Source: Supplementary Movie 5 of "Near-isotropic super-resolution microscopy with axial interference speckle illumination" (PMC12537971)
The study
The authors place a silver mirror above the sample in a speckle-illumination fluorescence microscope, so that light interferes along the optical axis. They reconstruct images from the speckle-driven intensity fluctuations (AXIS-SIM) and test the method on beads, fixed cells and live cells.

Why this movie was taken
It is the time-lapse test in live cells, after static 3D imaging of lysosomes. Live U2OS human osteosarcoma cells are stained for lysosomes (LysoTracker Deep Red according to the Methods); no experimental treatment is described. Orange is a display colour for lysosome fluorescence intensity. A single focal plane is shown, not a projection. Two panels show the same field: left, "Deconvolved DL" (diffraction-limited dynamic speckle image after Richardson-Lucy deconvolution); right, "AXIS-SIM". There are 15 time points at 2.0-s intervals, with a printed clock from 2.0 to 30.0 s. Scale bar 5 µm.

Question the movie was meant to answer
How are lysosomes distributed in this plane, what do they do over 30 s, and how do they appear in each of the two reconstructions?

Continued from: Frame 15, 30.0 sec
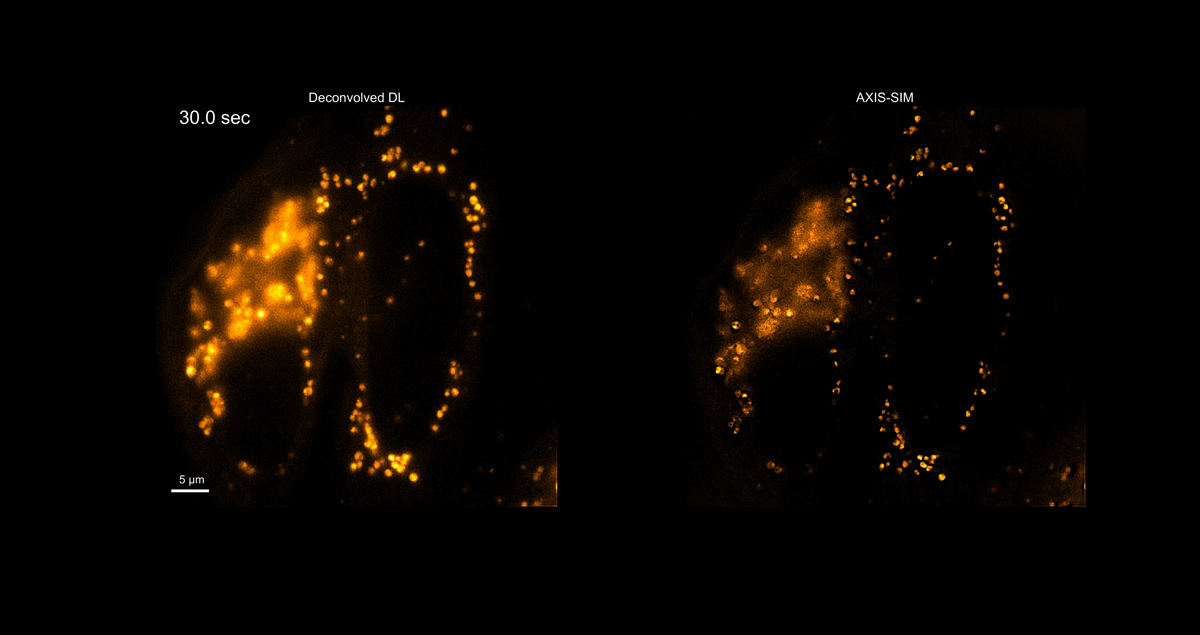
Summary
Lysosomes are acidic digestive compartments. Their V-ATPase pumps in protons that trap LysoTracker, so the signal marks acidic lumens. In other cells, dynein and kinesins move lysosomes along microtubules at a median of about 0.6 µm/s during active runs (PMC3908945), with pauses between, and ER tethers such as SNX19 hold them near the nucleus (PMC8316374). Here, from 2 to 30 s, most lysosomes held their places, as paused, tethered or crowded ones would. One cell lined its elongated nucleus with single lysosomes and short files, plus a lower-pole cluster. Its neighbour crowded lysosomes to one side of its nucleus, perhaps near the microtubule-organizing centre.

A few lysosomes moved slowly in one direction. In a file beside the elongated nucleus, one slid past its neighbours throughout, covering just over 2 µm at about 0.08 µm/s. Beyond the tip of the dense mass, another rested until 18 s and then moved about 1.6 µm to the edge of a small cluster. An elongated one crept about 1 µm, and a chain member at the lower pole faded from this plane between 22 and 28 s. Within the dense mass, a rosette of small lysosomes above a compact clump kept its arrangement; only the contrast of the gap between them varied. Lysosomes flickered in place from frame to frame, with near neighbours tending to flicker together, so the flicker cannot be read as pH change.

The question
The movie answers partly. Distribution in this plane is clear from 2 s: perinuclear files in one cell, a dense one-sided mass in its neighbour, and little signal over the nuclei. Behaviour is partly answered: the frames show a mostly still population with a few slow, directed shifts of 1 to 2 µm and no clear fusion or fission, but 2-s sampling in one plane could miss fast runs, brief contacts or movement in depth. The comparison is clear for appearance: AXIS-SIM separates neighbours and shows persistent rings where the deconvolved image shows mostly filled spots, although the dense mass stays hazy in both. AXIS-SIM brightness is less steady, varying about 12% from frame to frame in still lysosomes against 6% in the deconvolved image, and it sometimes nearly loses moving ones. The largest rings also have faintly dim centres in the deconvolved image, but whether they are real lumenal structure stays open, since no independent reference is shown.

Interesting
1. Neighbouring cells arrange their lysosomes differently. This could reflect nutrient state, cell-cycle stage, cell thickness or centrosome position. The difference is clear in this plane, but its cause is unknown. Whole-cell stacks with centrosome and microtubule labels, then starvation and refeeding, would test it.

2. A few lysosomes travel slowly past or toward neighbours that stay still. I am confident of the movement and unsure of its cause. Motors working against tethers or crowding, repeated short runs unresolved at 2 s, or pulling by a moving ER tubule could each explain it. Faster volumetric imaging with ER and microtubule labels, nocodazole or dynein inhibition, and a content-mixing assay would separate these and show whether arrivals lead to fusion.

3. A large rounded body in the dense mass persists throughout and looks textured in AXIS-SIM. It could be an enlarged endolysosome or autolysosome, or several unresolved lysosomes; my confidence is low. LAMP1 and LC3 labelling with correlative electron microscopy would decide, and would also test whether the smaller rings have dye-poor cores.

